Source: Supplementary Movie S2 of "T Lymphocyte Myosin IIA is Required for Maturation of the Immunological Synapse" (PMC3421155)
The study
The authors use siRNA to lower the myosin IIA heavy chain (MYH9, gene Myh9) in primary mouse CD4+ T cell blasts carrying the AND transgenic T cell receptor (TCR). They test what this myosin does in the contact, called the immunological synapse, that T cells form with a fluid supported lipid bilayer standing in for an antigen presenting cell.

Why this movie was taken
It compares TCR distribution over time in two treatments. Left panel ("Ctrl"): control siRNA. Right panel ("MyH9 KD"): Myh9 siRNA #1. The bilayer carries the agonist peptide-MHC I-Ek-MCC (20 molecules/µm²) and Cy5-ICAM-1 (200 molecules/µm²); ICAM-1 is not the signal shown. Grey levels show TCR labelled with Alexa568-H57 Fab; brighter means more TCR. The text describes TCR imaging by TIRF microscopy, which favours signal near the bilayer. The caption gives 6 s between frames; there are 35 frames. No clock or scale bar is visible, and time since cell contact is not stated.

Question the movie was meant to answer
How is TCR distributed and how does it move within the contact over time, and does this differ when MYH9 is reduced?

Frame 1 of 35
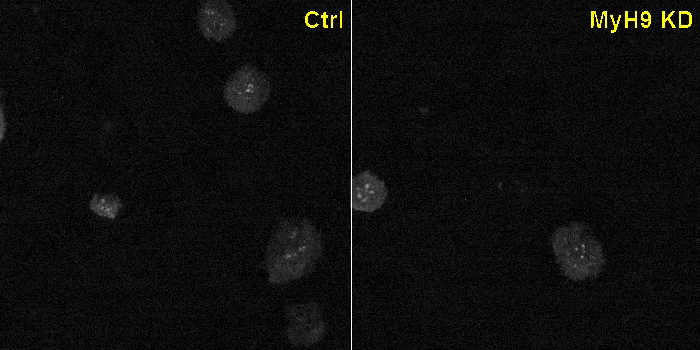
These CD4+ T cells are pressed against a bilayer that imitates an antigen presenting cell: ICAM-1 holds them through the integrin LFA-1, while I-Ek-MCC engages the AND TCR. In other work on such bilayers, engaged TCRs gather into signalling microclusters, form largely at the spreading edge, and are carried inward by retrograde actin flow and dynein to a central cluster (cSMAC) where signalling ends. Myosin IIA contracts actin arcs in the outer contact, but how much of the inward transport depends on it is disputed; the movie tests this by lowering MYH9.

The cells are already at different stages of contact. In the control panel, the rounded cell in the upper part has spread and holds several bright TCR clusters near its centre, over a dim, even layer of probably unclustered receptor. The large cell below it has a loose row of clusters, and a small, ragged contact has grainy TCR throughout, so it has probably just begun to attach. Both knockdown cells have also spread and formed TCR clusters, mostly in the inner contact, so strong MYH9 dependence of initial clustering is not evident here. No cell has one compact cSMAC yet. A single frame cannot show transport, and knockdown in individual cells is not visible.

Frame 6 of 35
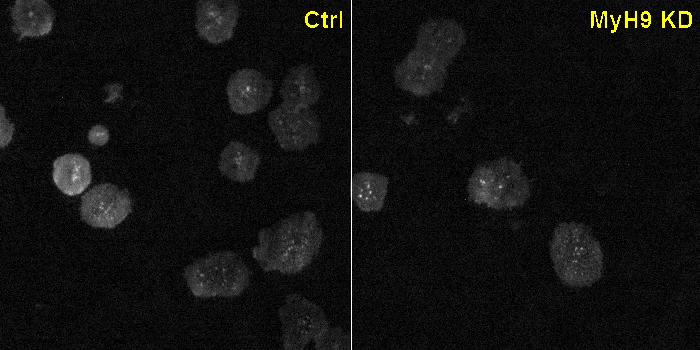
More T cells are landing and spreading, and TCR gathers into clusters as they do. The small, ragged control contact became a rounded disc with inner TCR clusters by the next frame, supporting the idea that it had just attached. Within about 24 s more, fine clusters dotted much of its contact. Other new contacts begin as patches that expand and fill in, as expected when actin polymerisation drives spreading and LFA-1 binding to ICAM-1 holds the membrane down.

Knockdown cells do this too: two separate patches in the middle join into one broad contact with bright clusters within two frames, and another pair spreads almost as quickly. Early spreading and clustering therefore show no obvious block, though residual myosin IIA could suffice.

In the upper control cell, the central clusters draw closer around one dominant spot, probably early coalescence. The knockdown cell at the panel edge keeps several separate clusters, but its age is unknown, so this is not yet a difference in transport.

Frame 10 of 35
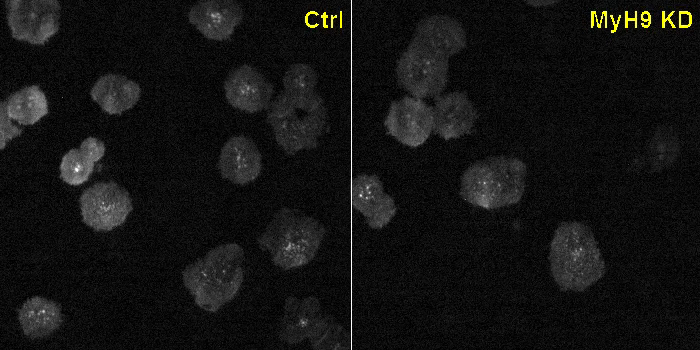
Two control T cells now gather their engaged TCR into compact central clusters. In the small, bright cell, scattered clusters line up in a short row, which shortens over about 18 s into one dominant spot, only about 36 s after this cell first touched down. In a dim cell at the lower right, a loose ring of fine clusters closes onto its centre over the same time. Because scattered clusters dwindle as each spot forms, inward transport and merging are more likely than new clustering in place. These resemble early cSMACs. Most other control cells still hold separate clusters, and the upper one has lost its dominant spot, so the coalescence I suggested there has not held.

Newly landing cells go from ragged patches to rounded contacts within one or two frames in both treatments, again arguing against a strong MYH9 requirement for spreading.

Established knockdown cells keep several dispersed clusters, mostly in the inner contact, and none condenses as tightly. Since most controls have not either, two cells cannot establish a transport defect. The knockdown cell at the panel edge pushes out a broad lobe within one frame, while its clusters stay in the older part of the contact.

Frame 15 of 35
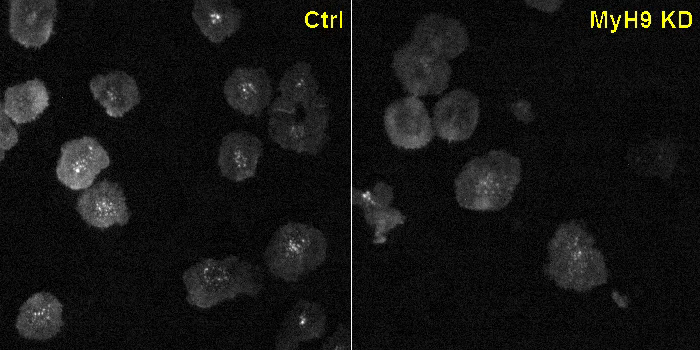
Control T cells keep drawing engaged TCR inward. The dim lower-right cell finishes condensing its clusters into one compact spot, which brightens to nearly six times that cell's typical TCR level, and the large cell above it tightens its clusters into a central group. The cell at the upper edge draws separate clusters into one bright group, while a cell near the upper-left corner goes from nearly even TCR to a few central clusters. The upper cell that lost its dominant spot still holds several.

Consolidation is not steady. In the small, bright cell, a neighbouring patch (its own lobe or possibly a second cell) fuses with the contact within one frame, and by the last frame the single spot has become several clusters, some strung toward the new area. The fusion may have drawn it apart, though sharper focus could also resolve a tight group.

The edge knockdown cell draws its clusters toward one bright focus, so centripetal gathering persists with MYH9 lowered. Its opposite, ragged end is the advancing one: the body shifts that way and leaves the clusters toward its rear. This resembles a synapse losing symmetry; in other work, myosin II tension sustains that symmetry (PMC7049817). The large knockdown cells keep dispersed clusters.

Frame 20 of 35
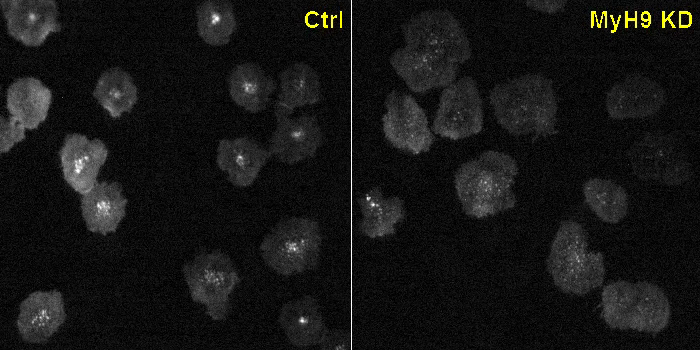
Control T cells are now centralising engaged TCR more widely. In the right-hand group, the gap between two touching cells closes and the lower cell's scattered clusters condense within 12–18 s into a central group, which persists. The partner below the small, bright cell also tightens its clusters, though the lower-left control cell still keeps its own in a loose group.

Knockdown cells are mostly landing and spreading: several small patches become broad contacts within two or three frames, some with spiky edges suggesting actin-rich protrusions. Actin-driven spreading is thus vigorous with MYH9 lowered. Fine TCR clusters appear in these contacts, but newcomers are too young to judge for transport. The older large knockdown cells are more informative: over 30 s they keep many small, separate clusters, mostly in the inner contact, consistent with slower inward transport or merging, though not proof.

The edge knockdown cell pulls its ragged protrusions into a rounder contact, but its bright focus comes apart: the clusters string out from the trailing edge into the body as the body shifts away. The two rearmost bright clusters hold nearly fixed positions over the last two frames, as expected if bilayer-bound pMHC anchors their TCR.

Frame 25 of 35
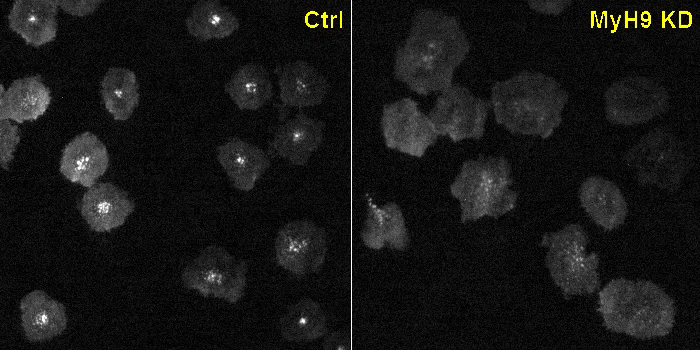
Control T cells continue to centralise engaged TCR. The lower-left cell, whose clusters were still loose, gathers them into a compact central group over about 24 s. In a control cell at the left edge, many inner clusters stand out within the last 6 s, but every control contact sharpens in that same step, so a focus change probably revealed clusters that were already there. Control edges keep protruding and retracting while the central clusters hold together.

Knockdown cells centralise less completely. The large uppermost one gathers clusters into a few loose central patches, and the middle and lower ones hold many separate dots in the inner contact, so some inward movement persists without merging. Fine clusters look fainter in all the knockdown contacts at the last frame, again more likely focus than loss of clusters.

The edge knockdown cell moves off, leaving a thin tail of TCR clusters. The rearmost ones stay where they were while the cell draws away, so bilayer ligand probably holds them. In other work, T cells that break synapse symmetry and start to migrate leave trails of TCR-rich vesicles on such bilayers (PMC6748831). Low myosin IIA could favour such a break, but this is one cell.

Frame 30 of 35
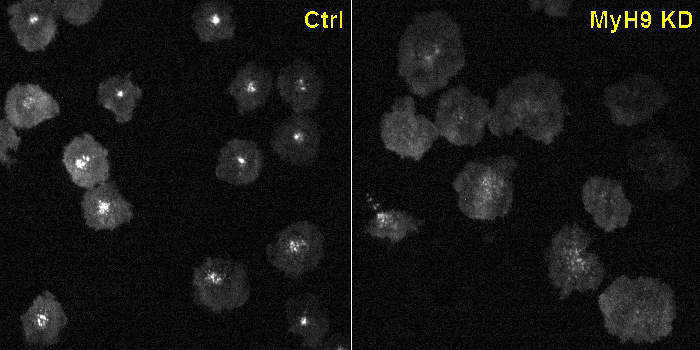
Control T cells are moving from clustering engaged TCR to consolidating it. In the small cell above the bright pair, a few central clusters merge within about 18 s into one spot, which then holds its place while the cell edge keeps protruding and retracting. The central TCR pool is thus largely insulated from edge movements. In the left-edge cell, the inner clusters close up only slightly into a small, dim group. Merging is not universal: the upper cell of the bright pair keeps a satellite cluster beside its main group.

The uppermost, middle and lower knockdown cells hold TCR clusters in the inner contact, but as loose groups of many separate dots; other knockdown contacts stay broad with fine, nearly even TCR. Centralisation thus goes on with MYH9 lowered, while merging into one pool lags behind the controls, which strengthens the case that myosin IIA aids transport or merging.

The edge knockdown cell's contact shrinks, and the clusters still within it draw into a bright group on its trailing side. Its tail persists as separate TCR dots that do not follow the body, probably receptors held by bilayer ligand on thin membrane strands or shed.

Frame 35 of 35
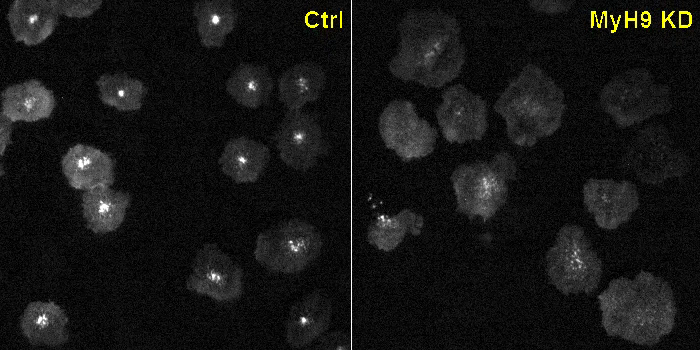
Control T cells now mostly maintain and tighten the central TCR pool. In the upper cell of the bright pair, the satellite cluster I noted draws into the main group over about 30 s, even as the cell pushes out a protrusion and withdraws it within the last 6 s. The small cell's single spot also persists through constant edge remodelling. Such stability suggests that inward transport continues, or that the centre traps what arrives. The left-edge cell keeps only a dim, grainy group.

The uppermost, middle and lower knockdown cells still concentrate clusters in the inner contact, and the group brightens slightly in the last two, yet as many separate dots. Others stay nearly even. The brightest TCR spot is now typically about five times a control cell's own median level, but only just over twice in knockdown cells. Centralisation thus persists with MYH9 lowered, but consolidation into one central pool does not appear, suggesting that myosin IIA probably helps sustain transport or merging, though fewer clusters could contribute.

The edge knockdown cell puts out rounded lobes away from its tail, whose TCR dots stay behind, probably still bound to ligand; its remaining clusters form a bright group on the side facing the tail, not at the centre.

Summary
CD4+ T cells bind ICAM-1 through LFA-1, spread by actin-driven protrusion, and cluster TCRs engaged by I-Ek-MCC. Elsewhere, actin flow and dynein carry such clusters inward (PMC4923147). At 0 s a few spread cells in both treatments already hold separate TCR clusters. By 54 s many more have landed, often rounding into broad contacts within one or two frames, and two control cells have gathered TCR into compact central clusters. By 114 s control cells widely centralise TCR. From 144 to 204 s these clusters merge or tighten into bright central pools resembling cSMACs, which persist while the cell edge keeps protruding and retracting. Control cells are not uniform: some still hold several clusters at the end. MYH9-knockdown cells spread readily and form TCR clusters, but these stay fine and separate. The uppermost, middle and lower cells concentrate them loosely in the inner contact without a single central pool, and one edge cell moves away from its clusters, leaving a trail. Myosin IIA therefore probably aids inward transport, merging or retention more than spreading, in line with slower early TCR transport under myosin inhibitors (PMC3275606).

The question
Largely for distribution, partly for movement. In control cells TCR goes from scattered clusters (frames 1 and 10) to central groups (20 and 25) and mostly compact pools (35). With MYH9 reduced, TCR stays nearly even or in separate dots, with loose centralisation in a few cells (25 and 35). Many cells were seen landing, so ages can be matched: about 144 s after landing, the brightest TCR spot is 2.6–6.1 times the cell's own median in ten control cells, but 1.8–2.7 times in four knockdown contacts. Late landing therefore does not explain the difference. Focus shifts during the movie, notably sharpening the control field at frame 25, but single dots left on the bilayer in the knockdown panel stay sharp, so blur alone is an unlikely cause. Single clusters in the crowded contacts cannot be followed reliably at 6 s intervals, so speeds remain unmeasured. Knockdown per cell is unknown and the cells are few, so mechanism remains open.

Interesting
1. Several knockdown contacts look broader than control contacts (frames 20 to 35). The two largest arose from paired patches and may be two cells each; without them the median final area is still about 30% larger, but only about 10% larger at 90 s after landing. Myosin IIA contraction may limit spreading, or cell size may differ. Low to moderate confidence. Measure contact area against time since landing, and test rescue with siRNA-resistant MYH9.

2. The knockdown cell at the panel edge breaks symmetry, moves off and leaves TCR dots fixed on the bilayer (frames 7 to 35). Trails of TCR-rich vesicles are known from migrating T cells (PMC6748831), and myosin II tension is known to sustain synapse symmetry (PMC7049817). In the paper's companion ICAM-1 movie, knockdown rings open and some drag tails over minutes while control rings stay closed. Moderate confidence that this is loss of symmetry, low that the trail itself needs low MYH9. Label the membrane to separate vesicles from strands, and count such cells in both treatments.

3. Control cells consolidate at very different speeds, and not always steadily. The small, bright cell forms one spot about 36 s after landing, then shows several clusters after a neighbouring patch fuses with it (frames 10 to 15), while the left-edge cell never forms a bright pool. TCR or ligand engagement may differ between cells, or new membrane may pull a young pool apart. Low to moderate confidence, as focus also shifts. Image faster with fixed focus, and label actin and bound pMHC.

